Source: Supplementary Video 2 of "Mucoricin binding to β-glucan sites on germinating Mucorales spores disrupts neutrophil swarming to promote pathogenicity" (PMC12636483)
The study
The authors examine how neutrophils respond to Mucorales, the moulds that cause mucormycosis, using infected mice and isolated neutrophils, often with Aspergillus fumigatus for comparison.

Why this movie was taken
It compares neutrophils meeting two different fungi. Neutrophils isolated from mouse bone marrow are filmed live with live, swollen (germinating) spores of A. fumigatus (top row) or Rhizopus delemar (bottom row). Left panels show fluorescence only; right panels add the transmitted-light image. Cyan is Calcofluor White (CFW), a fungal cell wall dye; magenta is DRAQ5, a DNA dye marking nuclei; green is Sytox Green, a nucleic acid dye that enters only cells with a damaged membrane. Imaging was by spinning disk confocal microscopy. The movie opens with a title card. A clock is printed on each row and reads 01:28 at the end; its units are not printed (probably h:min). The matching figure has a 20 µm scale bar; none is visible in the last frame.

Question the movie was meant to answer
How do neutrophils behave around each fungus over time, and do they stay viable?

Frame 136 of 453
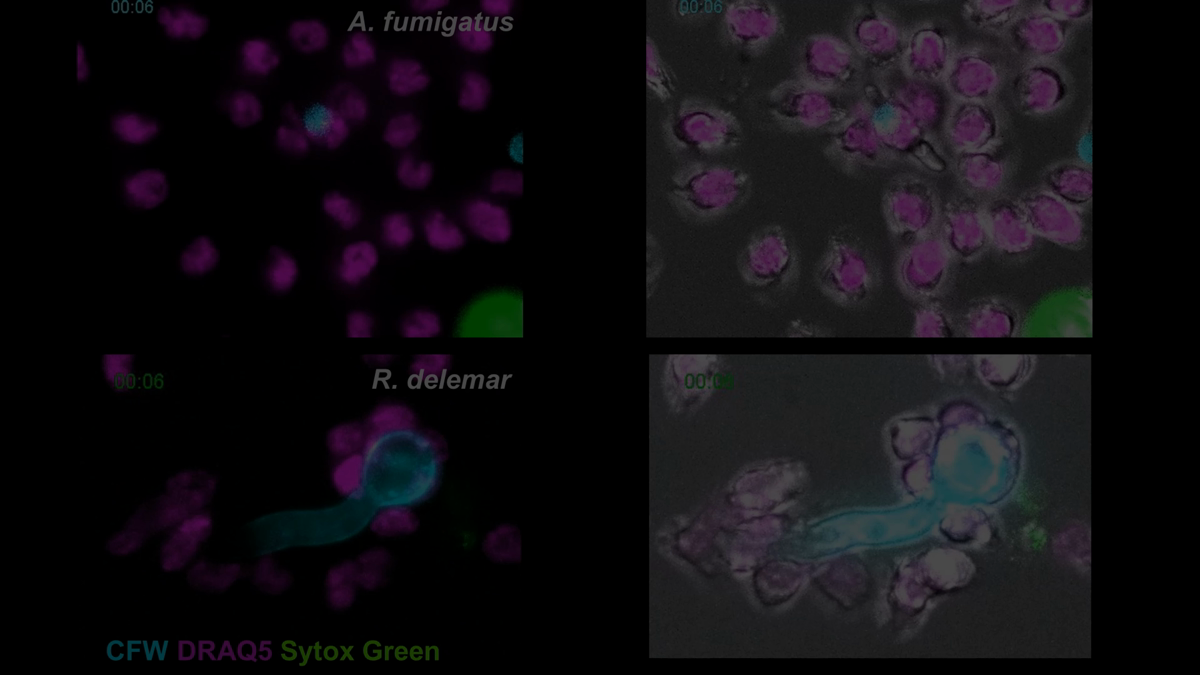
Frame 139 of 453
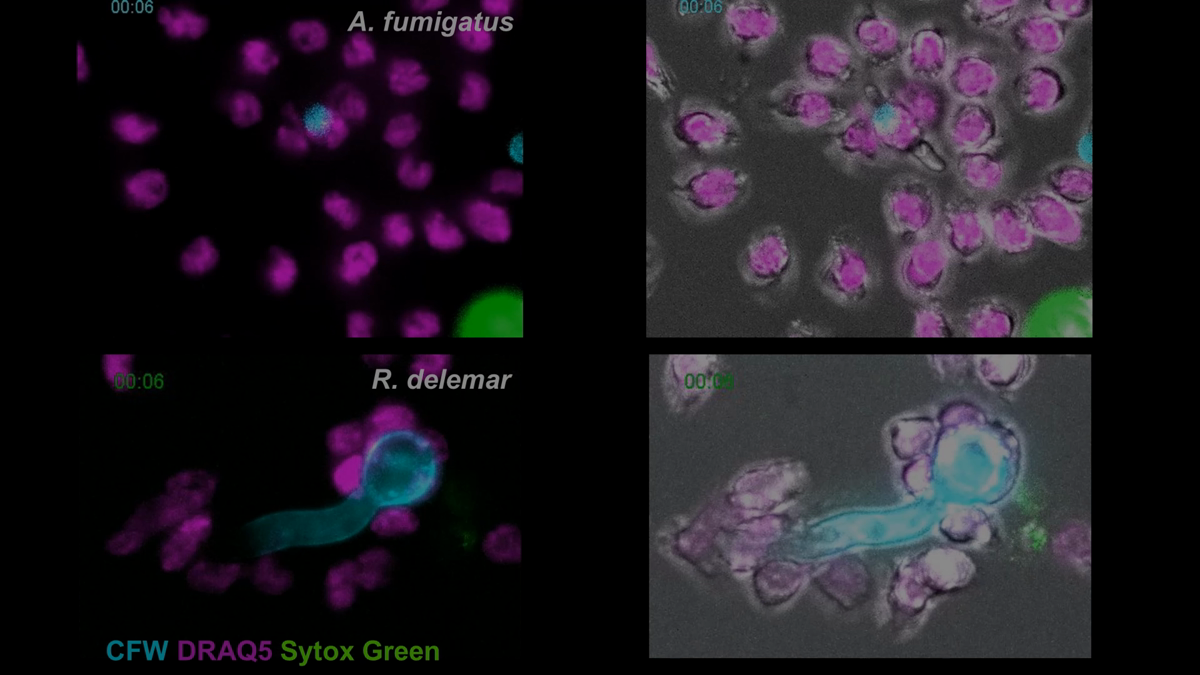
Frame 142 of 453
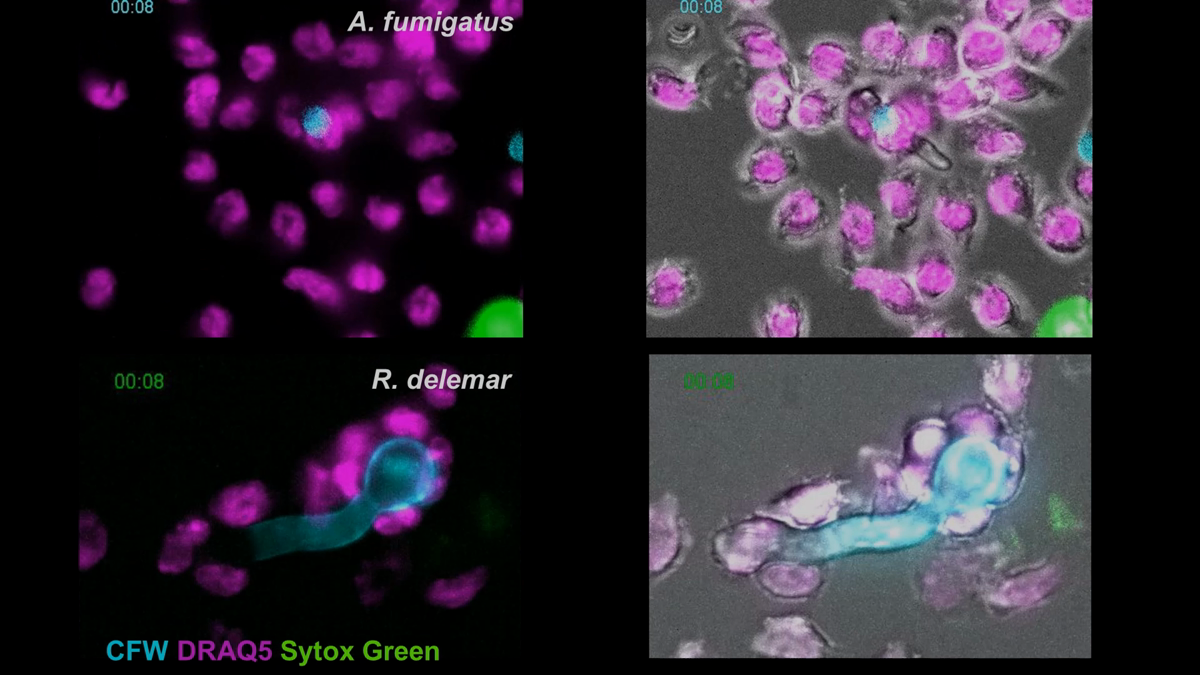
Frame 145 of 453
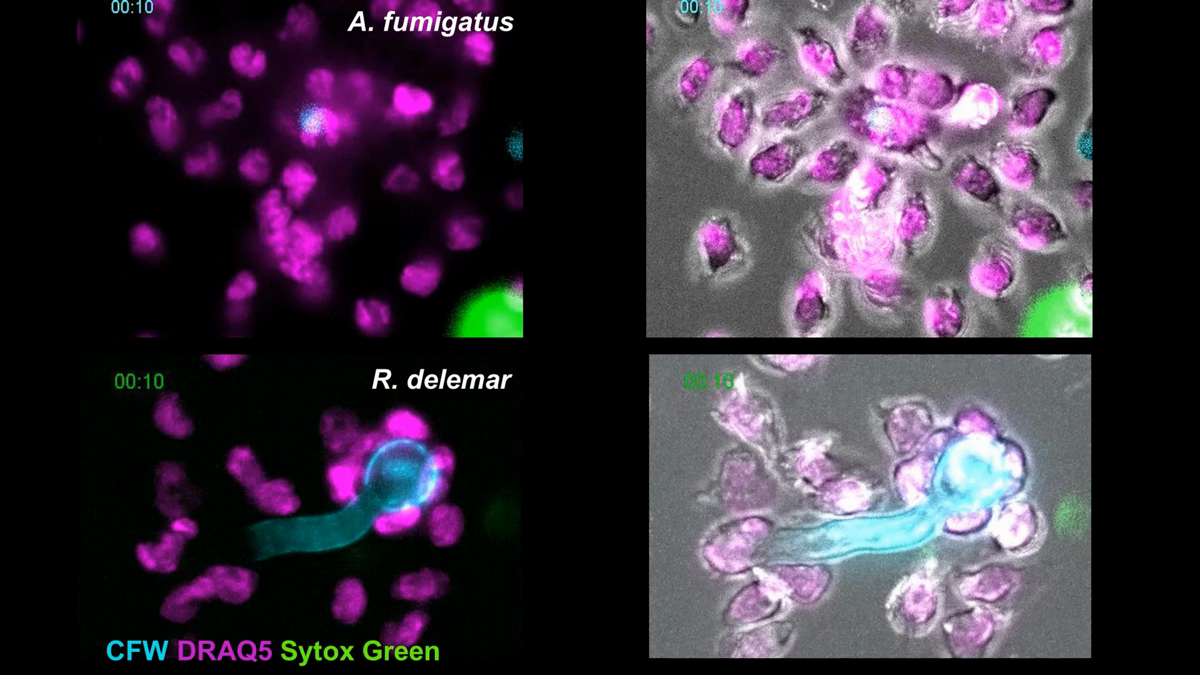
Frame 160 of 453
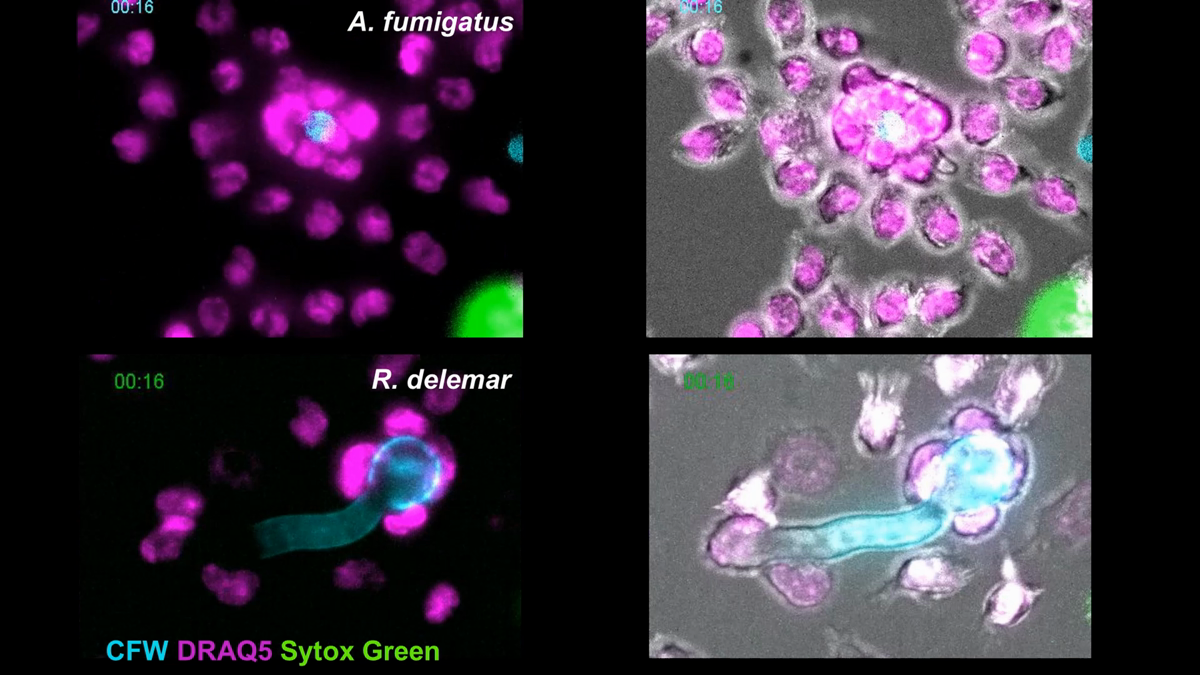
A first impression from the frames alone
A small A. fumigatus spore draws a multilayered swarm while the larger R. delemar germling holds only a one-cell collar. About three nuclei on the A. fumigatus spore at 00:06 become a closed ring by 00:16 and a stacked mass by 00:22 that persists. The R. delemar target has more surface, yet its collar stays about one cell thick and the early crowd at the tip disperses by 00:08. Target size alone would predict the reverse. Relay signalling between neutrophils may be engaged by one fungus and not by, or actively blocked by, the other. Local cell density differs between the fields.

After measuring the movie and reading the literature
Big swarm on Aspergillus, thin collar on Rhizopus
In the one pair of fields filmed, mouse neutrophils pile several cells deep on a short Aspergillus germling but form only a thin ring on a longer Rhizopus germling; the source paper already shows this pair and blames a Rhizopus toxin, but the Rhizopus field held fewer neutrophils and other Rhizopus germlings in the paper carry larger clusters.

The deciding tests (matched density over many targets, a relay readout or block, Annexin in these cells) cannot be run here, and the one density check possible went against a fair comparison. There is one target per species.

For that pair the contrast is real. At 10 min first-shell neutrophil coverage is equal (0.39 on A. fumigatus, 0.41 on R. delemar). On A. fumigatus the first shell closes by 16 min (0.93) and the second fills to 0.66 by 24 and 0.83 by 40 min. On R. delemar the first falls to 0.31 and 0.19, and the second never exceeds 0.06 in 14 samples. The order holds at three thresholds and in bright field, despite A-row saturation.

The first reading needs correcting. The A. fumigatus target is a germling with two unstained germ tubes, about 18 µm long, so 'size predicts the reverse' is weak although R. delemar remains larger. The tip crowd disperses over 00:14-00:18, not by 00:08. The one-cell limit holds in one of two toxin-competent germlings: the Video 3 control gathers several layers at 44-84 min, outlined in Fig. S7, and untreated clusters in Fig. S8A average about 950 µm², more than my estimate of about 640 µm² for the A. fumigatus mass. The A field also held 1.2-2.3 times more free nuclear coverage at 10-20 min.

Contact toxicity is the best single explanation, at about 50%. Collar cells swell and lose nuclear dye from about 00:34 and later take up Sytox. The one mucoricin-RNAi germling keeps a large cluster; the paper adds galactose, purified toxin and Annexin tests. Unequal supply and field choice come second, at about 30%, though free cells pass the R. delemar target without joining. Fixed swollen R. delemar swarms, which argues against a relay that this fungus never engages. No relay signal is imaged, so that part of the interpretation is untested.

The paper already owns the contrast: Fig. 3C appears to print these targets, the text reports it, Fig. 4A plots smaller clusters for toxin-competent R. delemar from the first points, and Fig. S5 treats size. By its Methods a single layer of more than five cells is a swarm. What is left is that, in one germling, the second layer is missing at 16-28 min, before visible lysis. Early unseen apoptosis, low supply or blocked recruitment would all fit. Candida hyphae already show that fungal mass alone does not set swarm size. This is a lead, not a finding.

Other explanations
1. Unequal neutrophil supply and choice of field (about 30%, raised after). For: 1.2-2.3x more free nuclear coverage in the A field at 10-20 min; a second R. delemar germling with its own cells at the field edge; other R. delemar clusters are larger. Against: free neutrophils still pass the R. delemar target at 14-30 min without joining, and first-shell coverage is equal at 10 min.
2. Species difference in starting the relay, independent of toxin (about 10%). For: the stall precedes visible death. Against: PFA-killed 2 h and 4 h swollen R. delemar swarm robustly; the RNAi germling layers.
3. Toxin effect on recruiting signals before death (about 8%). For: timing, and the Fig. 4A control curve lags from the first points. Against: Annexin positivity at 30 min in the paper makes early death an equal explanation; nothing here images a signal.
4. Imaging artefact as the whole cause (about 2%). For: saturation, bloom, focus shifts. Against: bright field agrees and ordering holds at three thresholds.
'Target size predicts the reverse' is weak: the A. fumigatus target is itself a two-tube germling.

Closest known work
Nearest: PMC12636483 (source, opened): same pair, same contrast, with a tested toxin mechanism. Left as new: only that the second layer is already absent at 16-28 min before visible lysis, in 1 germling.
- PMC12256248 (opened passages): human neutrophils swarm strongly on Candida hyphae despite less fungal mass than yeast clusters, recruit within 30 min, plateau by 2 h; LTB4 receptor antagonists shrink swarms. Similar kinetics to the A. fumigatus row; no Mucorales or toxin.
- PMC7184738 (opened passages): swarming on patterned live fungi; A. fumigatus patterned; no Rhizopus.
- PMC7372224 (opened passages): pioneer clusters need calcium/Cx43/ATP signalling to amplify; pioneers still arrive when Cx43 is blocked. Analogue only, at zebrafish wounds.
- PMC11705959 (abstract seen in search, not opened): SYK inhibitors impair swarming on fungal targets.

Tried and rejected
- Automatic nucleus counts failed: the merged A mass collapses to a few peaks and lobed R nuclei count twice. Replaced by shell coverage.
- First shell analysis used an R 'head' mask 109 px wide that swallowed the collar; redone with a 38 px radius disk and three thresholds.
- R. delemar zero values at 32 and 62-66 min coincide with focus loss; not read as cell loss.
- Green surge at 01:12 (0.69) is a one-time-point gain change that turns background green too.
- Supply check went against a fair comparison; supply rival raised from 15% to 30%, main explanation lowered from 65% to 50%.
- Video 3 cluster detector also missed the control cluster at many times although it is visible by eye, so its zeros do not mean no cluster.
- Equal display scale and bare-spore target both tested and rejected. Video 1 too coarse.

